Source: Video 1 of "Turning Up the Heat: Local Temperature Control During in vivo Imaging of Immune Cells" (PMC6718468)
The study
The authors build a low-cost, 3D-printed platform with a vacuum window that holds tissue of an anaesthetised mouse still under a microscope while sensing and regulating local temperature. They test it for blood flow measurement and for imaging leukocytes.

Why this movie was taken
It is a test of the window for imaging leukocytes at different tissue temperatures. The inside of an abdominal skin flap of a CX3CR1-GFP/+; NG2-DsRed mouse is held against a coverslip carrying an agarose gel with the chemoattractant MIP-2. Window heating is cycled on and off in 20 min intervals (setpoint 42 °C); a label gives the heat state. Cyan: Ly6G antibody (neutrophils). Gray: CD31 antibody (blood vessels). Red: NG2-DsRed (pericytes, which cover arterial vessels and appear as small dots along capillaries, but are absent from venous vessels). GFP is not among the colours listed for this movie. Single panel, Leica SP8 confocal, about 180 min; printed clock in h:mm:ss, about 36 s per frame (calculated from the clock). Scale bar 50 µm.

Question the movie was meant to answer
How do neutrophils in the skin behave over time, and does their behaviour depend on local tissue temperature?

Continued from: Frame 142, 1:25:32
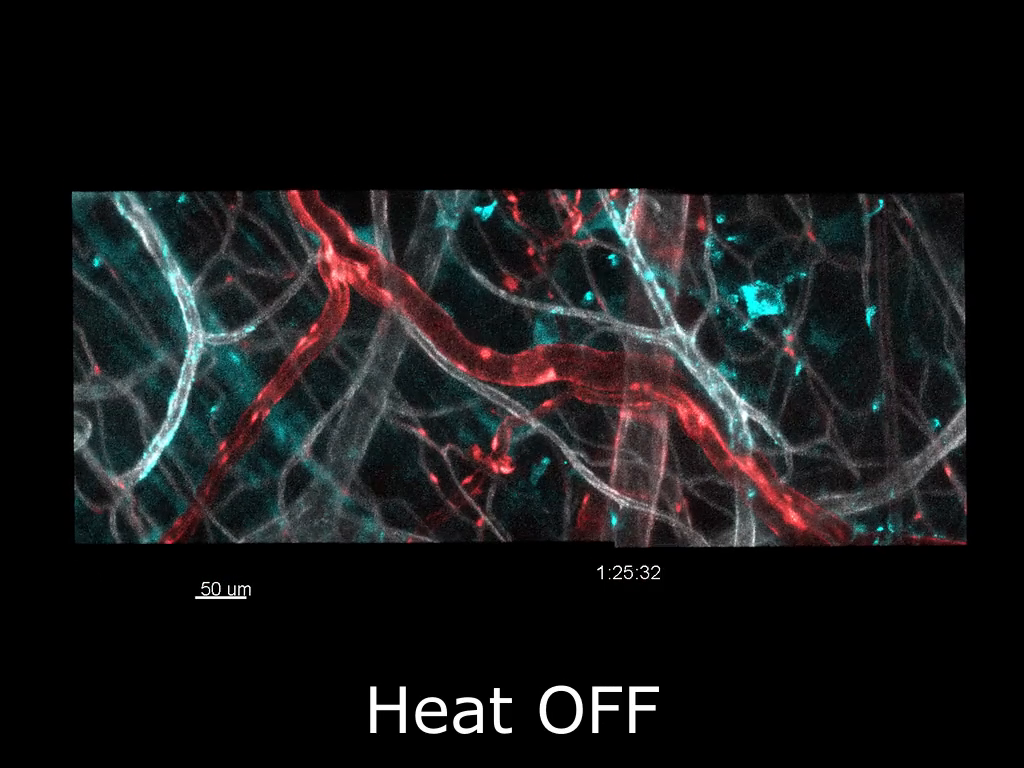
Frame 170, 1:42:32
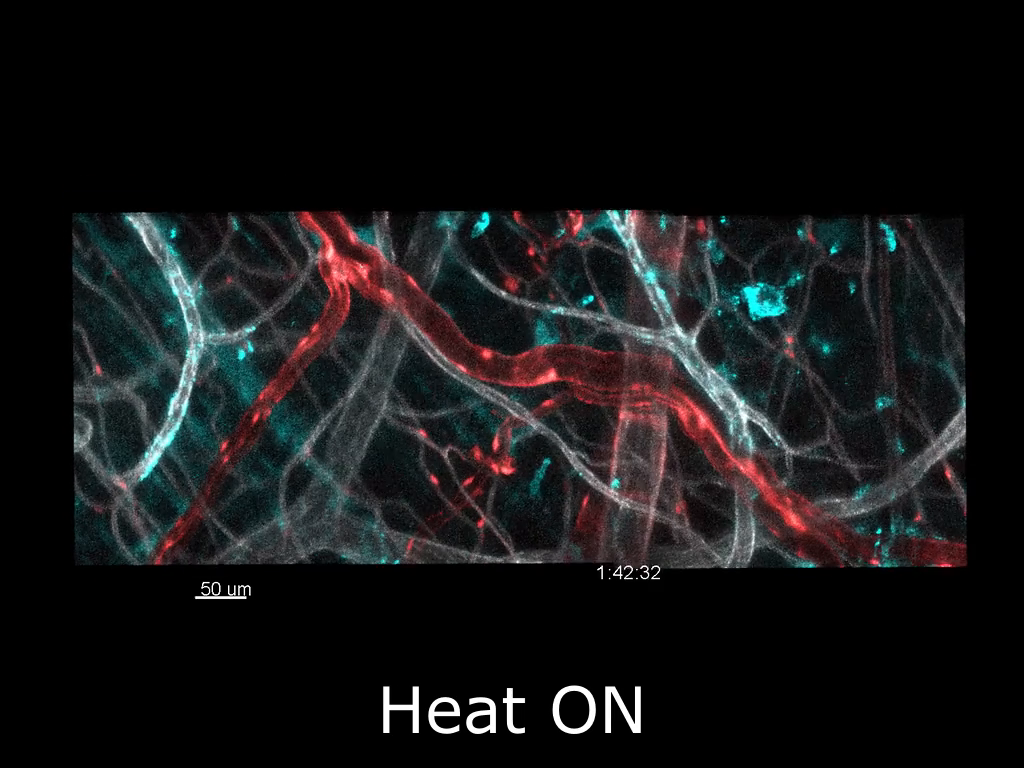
Several interstitial neutrophils keep crawling well into the unheated period, then slow or stall, much as in the previous off-cycle. The cell on the thin vessel beyond the cluster stays elongated and follows the vessel away from the cluster at about 8 µm/min until about 1:34, then barely advances. The cell near the pericyte pair creeps about 30 µm past it and rounds up by the same time. This second late stall strengthens the case that gradual cooling slows actin turnover, though pausing or local stop signals remain possible.

Rewarming gives a mixed answer. A cell nearer the lower venous vessel creeps at about 2 µm/min without heat and at about 5 µm/min over the last 3 min, while the rounded cell stays put.

Beside the left-hand venule, a compact neutrophil appears to move about 35 µm toward the side branch from 1:34 onward, starting before heat returns. A Ly6G strand lengthens from the cluster by 1:37 and then breaks up, so some cells may be leaving; the cluster's core does not grow. The arteriole keeps its calibre.

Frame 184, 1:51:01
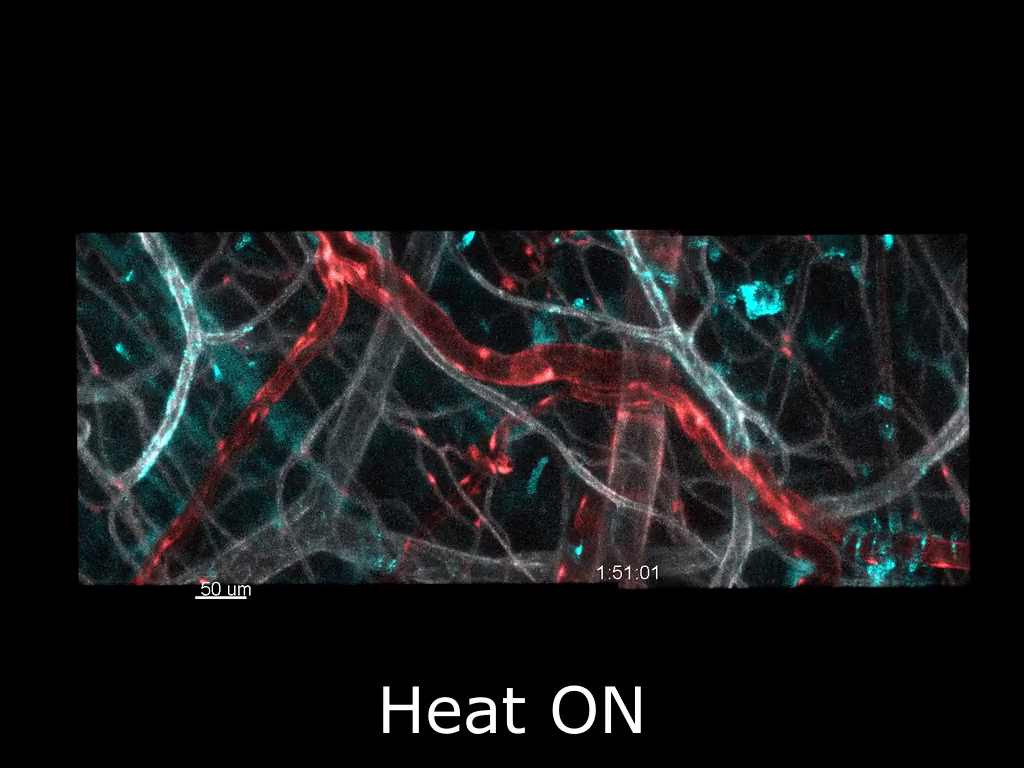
Rewarming coincides with a wave of neutrophil movement around the left-hand venule. From about 1:45 Ly6G signal bulges from this venule's wall above the side branch, stretches at 1:46–1:47 into a strand reaching outward, and then gives a compact cell beside a pericyte. That cell crawls on to about 65–70 µm from its start by 1:51, more than 10 µm/min. The sequence looks like diapedesis, but a projection cannot fix when the cell passed the wall. In the same few minutes another cell separates from the underside of the side branch, and at least two become distinct in the tissue on the venule's far side, so more neutrophils now probably lie outside this vessel.

A separate neutrophil below the central arteriole also accelerates. It hardly moves for the first minute, crosses the thin NG2-negative vessel there at about 1:44, and from roughly 1:47 moves at 11–13 µm/min. It covers about 75 µm in 8.5 min, heading away from the cluster. Delayed acceleration after heat-on strengthens the case that warming speeds actin turnover and contraction.

Not every cell responds. The cell that had been creeping near the lower right-hand venous vessel slows and shifts only about 15 µm, and the lone pericyte-side cell stays put. Beside the upper right-hand venule, a Ly6G patch on the wall enlarges from about 1:47 and extends some 20 µm outward, as expected if an adherent neutrophil is leaving.

The cluster does not grow, and the arteriole keeps its calibre. Tissue sliding exposes more Ly6G deposits by the lower arteriole, so their apparent increase is not evidence of recruitment.

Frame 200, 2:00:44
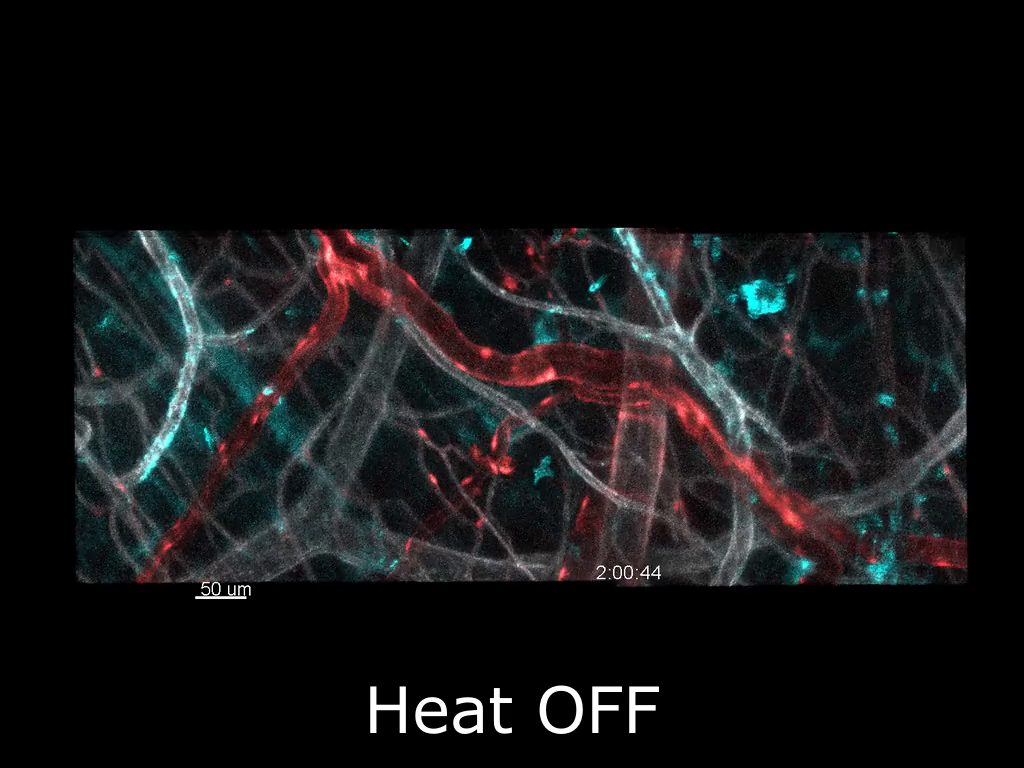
Extravasated neutrophils are now crawling briskly in the warmed tissue around the left-hand venule, and one reaches the arteriole. It starts between the two vessels, travels about 45–50 µm at roughly 7 µm/min, and reaches the NG2-positive wall by about 1:57, where it slows. A thinner Ly6G shape approaches along the same wall. In mouse skin, other work shows that arteriolar pericytes can attract neutrophils that have exited through venules, which fits this stop. Here, contact is a guess: a projection could place the cell above or below the wall.

Near 1:59 another neutrophil appears beside the venule, then lies about 35 µm further along by 2:01. If it is one cell, that is nearly 18 µm/min; it probably emigrated from the venule. Across the venule, another appears to move at over 10 µm/min. This adds to the link between warmth and speed, although MIP-2 exposure is also longer.

The lone pericyte-side cell exchanges its elongated form for several protrusions without moving off, as if probing without a stable front. The cluster does not grow, and the arteriole keeps its calibre. Heat has only just gone off, so cooling is not yet tested.

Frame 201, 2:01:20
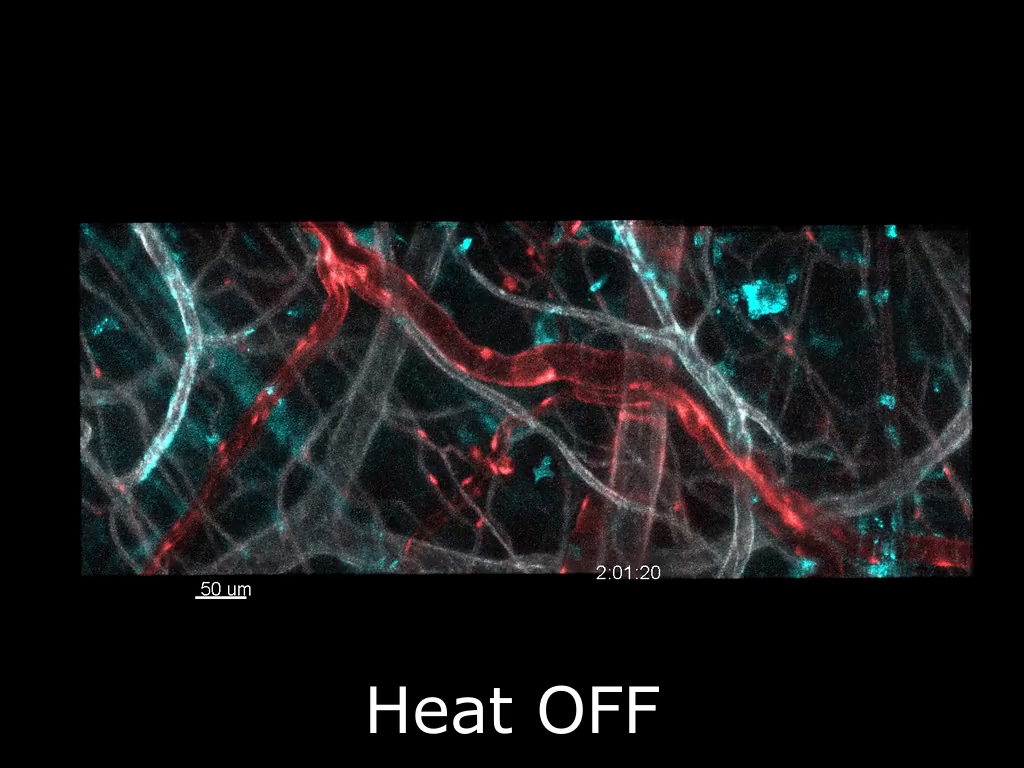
Most neutrophils hold their positions over these 36 seconds, too short a time after heat-off for cooling to be judged. The cluster, the pericyte-side cell with its several protrusions, and the elongated cell outside the upper right-hand venule keep their places and broadly their shapes. This means they did not make a fast run, but even slow crawling at 2–3 µm/min would barely show in one frame.

The exception is the fast cell between the left-hand venule and the arteriole. It contracts from an elongated to a compact, irregular body within about 10 µm of the NG2-positive wall and advances only a few µm. A neutrophil that had been moving near 20 µm/min has thus slowed abruptly as it meets the arteriole, where the first arrival still sits further along the same branch. The heater has been off too briefly to explain this, so contact with the wall or its matrix is likelier than cooling, though projection can mimic contact. Across that venule, Ly6G signal becomes more distinct and granular, which a slight focus change might explain.

The tissue slides about 9 µm after heat-off, consistent with thermal contraction, and uncovers Ly6G signal at the upper margin that is not new recruitment. The arteriole keeps its calibre.

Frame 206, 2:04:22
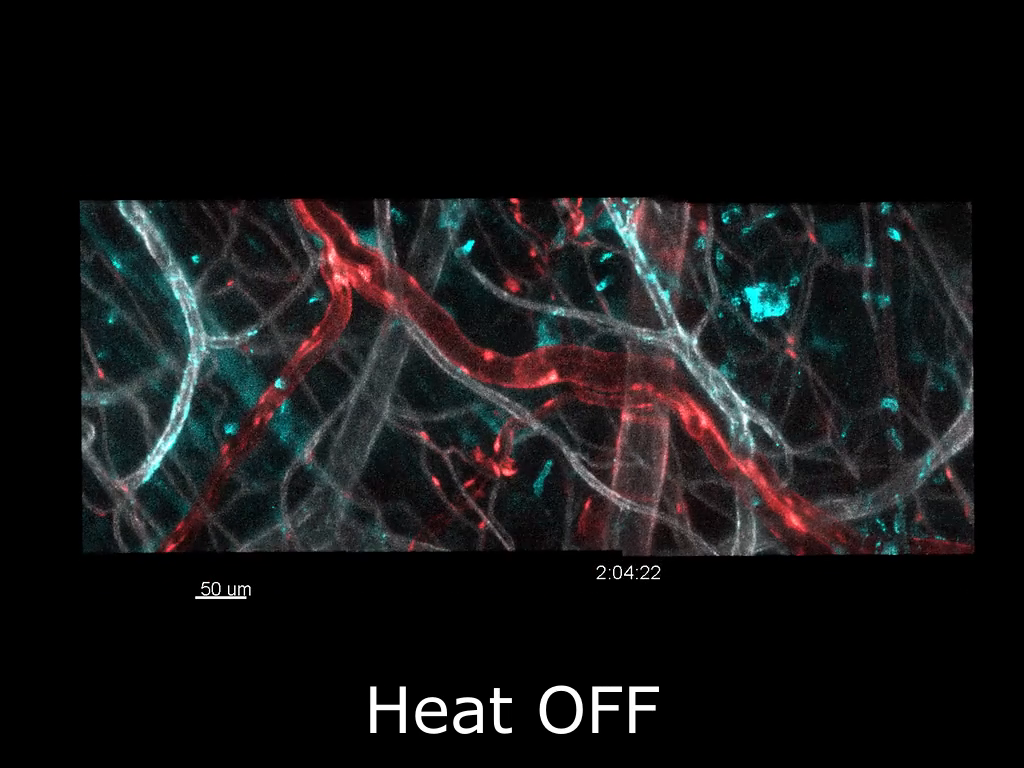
Neutrophils still reshape and make short moves in the first few minutes without heat, and one now crawls along the left arteriole branch. The fast cell that had stopped just short of it reaches the NG2-positive wall by about 2:02, stretches along it, shortens again and creeps about 20 µm up the vessel by the end, near 6–7 µm/min. This fits crawling on arteriolar pericytes, as other work in mouse skin describes [PMC6530229], although a projection cannot prove contact. The first arrival, further along the same wall, stays compact and in place.

The lone pericyte-side cell draws its several protrusions into one elongated body about 30 µm long, while its centre shifts only about 10 µm. That looks like repolarisation toward a single axis, and it happens as the window cools, so cooling has not yet abolished front-rear organisation.

Along the lower right, NG2-negative vessel, a Ly6G patch appears by about 2:02 and lengthens to 30–40 µm. It may be a neutrophil spreading and crawling on that vessel, or several cells; whether it is inside or outside the wall is unresolved.

The cluster and the presumed emigrants outside the upper right-hand venule hold position. Tissue sliding, not clearance, removes the lower-margin deposits, and the arteriole keeps its calibre.

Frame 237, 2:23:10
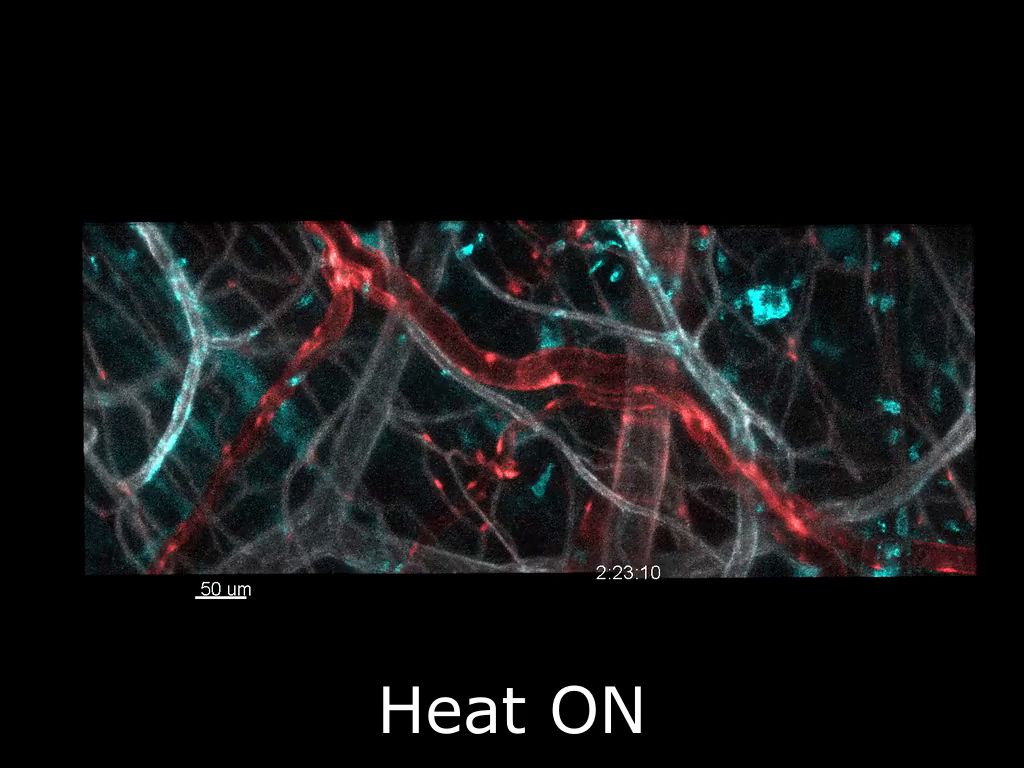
One neutrophil keeps crawling alongside the left arteriole branch through the whole unheated period, while many others slow or hold position. The cell that had reached the NG2-positive wall follows the vessel up to about 2:10, passes within about 20 µm of the neutrophil parked there, then continues roughly parallel to the arteriole towards its fork. It advances about 150 µm in 19 min, near 8 µm/min, with no clear slowing before heat returns. Cooling therefore does not stop every cell, and a strong guidance cue or low adhesion may sustain crawling. Arteriolar pericytes are one candidate guide [PMC6530229], but most of the later path lies a little outside the wall.

The Ly6G patch on the lower-right NG2-negative vessel shortens to a compact body at that vessel's outer edge by about 2:08 and later lies beside a pericyte-bearing capillary, as if it crawled off or out of the vessel. A cell among nearby capillaries makes only a short move of about 20 µm.

After heat returns, two cells set off quickly. One beside the presumed emigrants near the upper right-hand venule runs about 40 µm in 3 min, over 10 µm/min. Another, parked at the lower-right vessel's edge since about 2:15, moves about 20–25 µm into the tissue after 2:21. So prompt a response is suggestive, but only two cells show it.

The pericyte-side cell stays elongated in place, so polarity alone does not restore its migration. The cluster neither grows nor disperses, and the arteriole keeps its calibre. Renewed tissue sliding after heat-on uncovers deep vessels and Ly6G deposits, not new recruitment.

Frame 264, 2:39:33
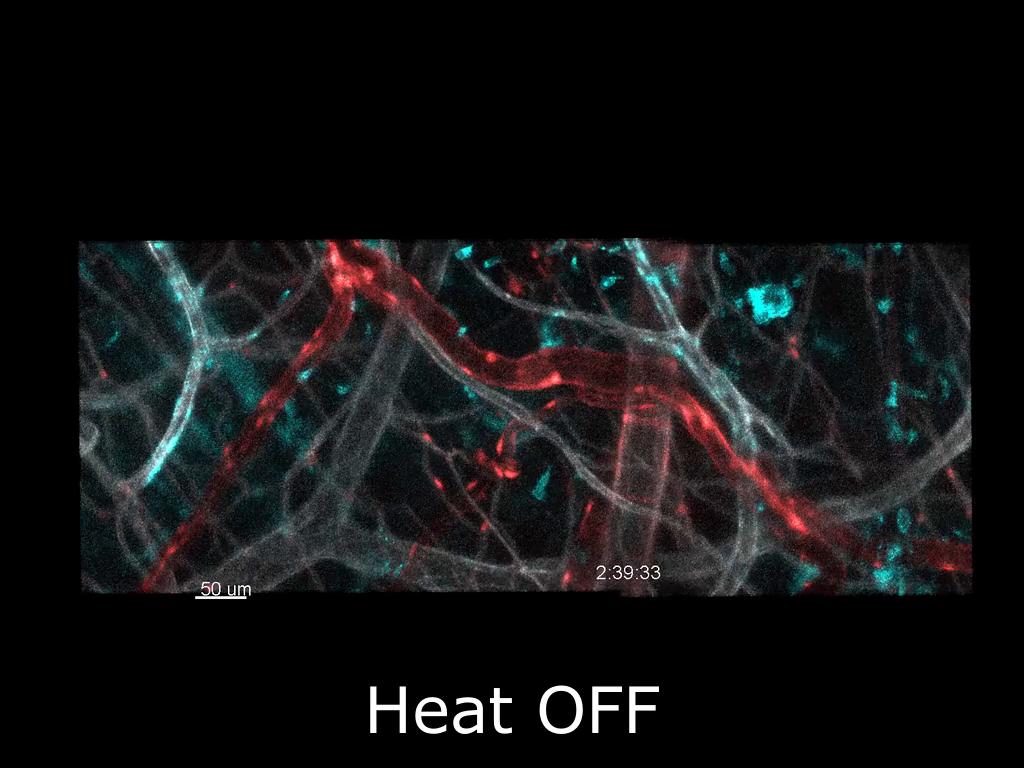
Warmed neutrophils again become most active late in the heating period, now around the central arteriole. By 2:34 a Ly6G-positive cell appears beside the thin NG2-negative vessel above it. The cell elongates, crosses the gap and reaches the NG2-positive wall by 2:39, covering 40–50 µm at about 8 µm/min and apparently slowing near the wall. This further apparent arrival at an arteriole fits pericyte-guided crawling described elsewhere, though a projection cannot prove contact.

Below the arteriole, a neutrophil sits on the accompanying NG2-negative vessel until about 2:36, then crawls about 30 µm along it to its edge by 2:39; it may be an adherent cell released to crawl or emigrate. Another cell moves about 30 µm toward the left arteriole branch. The late timing fits warming-enhanced actin turnover, but longer MIP-2 exposure could contribute.

The presumed emigrants by the upper right-hand venule rearrange and more elongated cells appear nearby. The pericyte-side cell stays put, the cluster does not grow and the arteriole keeps its calibre. Heat has only just stopped, so cooling remains untested.

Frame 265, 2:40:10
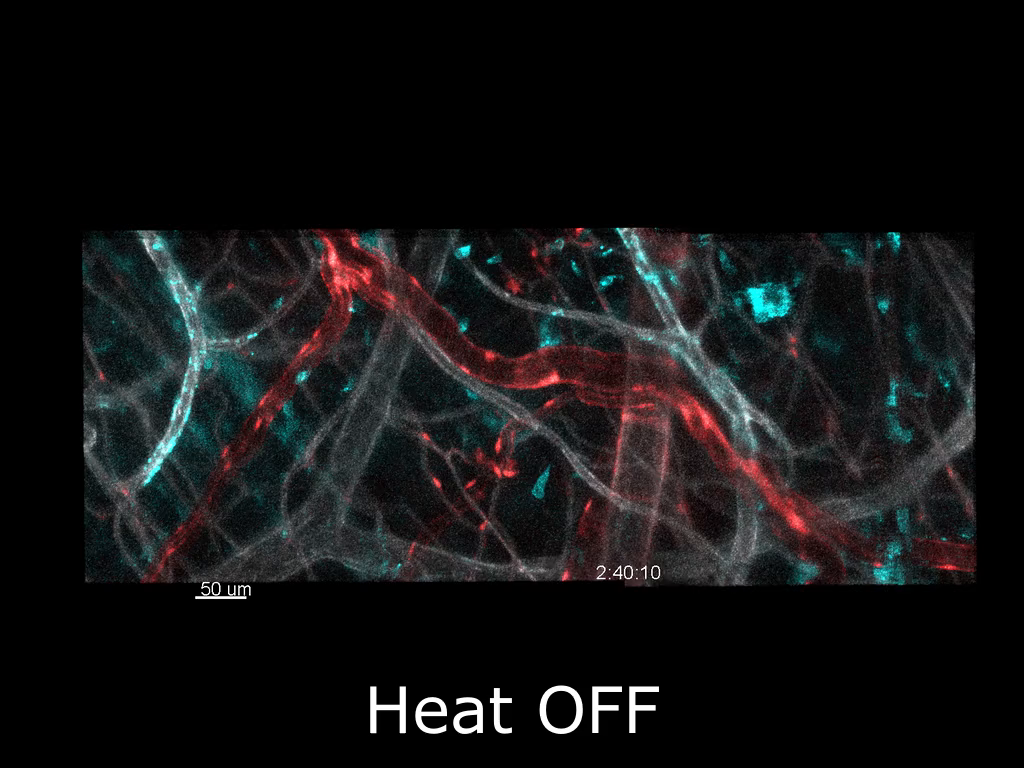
Neutrophils mostly hold position in these 36 seconds, too short a time after heat-off to test whether cooling slows them. The lone pericyte-side cell keeps its tapered, polarised shape without advancing. The compact cell beside the left arteriole branch and the cluster also stay where they were.

The clearest change is along the left-hand venule, where Ly6G resolves from a smoother lining into discrete spots along the wall, some smaller than a whole cell. They are probably adherent neutrophils, or parts of them, coming into better focus. The same granularity appeared just after the previous heat-off, again with tissue sliding (about 12 µm now), so thermal contraction shifting the focal plane is likelier than a burst of adhesion.

On this venule's side branch, an elongated Ly6G shape lies about 10 µm nearer the venule. It may be a neutrophil crawling along the vessel, but the focus change makes one step inconclusive. The arteriole keeps its calibre.

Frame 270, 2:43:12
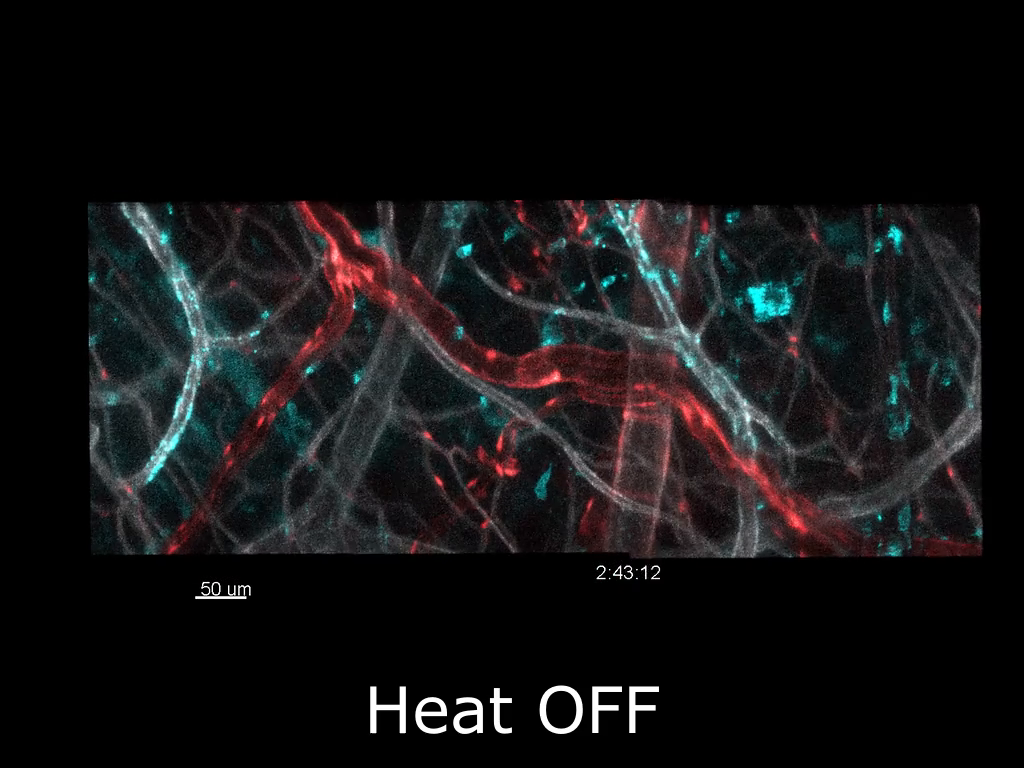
Neutrophils keep crawling at moderate speed and reshaping about 3–4 min after heat-off, when the tissue has probably lost only part of its warmth. The clearest mover follows the thin vessel that continues the left-hand venule's side branch: it advances about 18–20 µm towards the venule, near 6 µm/min, extending the step seen just before. The cell below the central arteriole moves about 10–15 µm along the edge of the accompanying NG2-negative vessel. Beyond the cluster, a compact cell stretches to roughly 20–25 µm along a thin vessel with little net movement. This looks like polarisation, suggesting that actin-driven front-rear organisation still works, as it did early in the previous off-period.

The cell that had reached the central arteriole's NG2-positive wall stays there, shifting only a few µm, and the compact cell on the left arteriole branch holds position. No cell clearly makes a run above 10 µm/min, which fits early slowing but could equally be pausing. Presumed emigrants beside the upper right-hand venule rearrange without clearly dispersing, and the pericyte-side cell changes outline only in place. The cluster neither grows nor breaks up, giving no sign of an amplifying swarm.

The left-hand venule keeps its spotted Ly6G, and the arteriole its calibre. Tissue sliding of roughly 25 µm removes the lower-margin deposits, so their loss is not clearance.

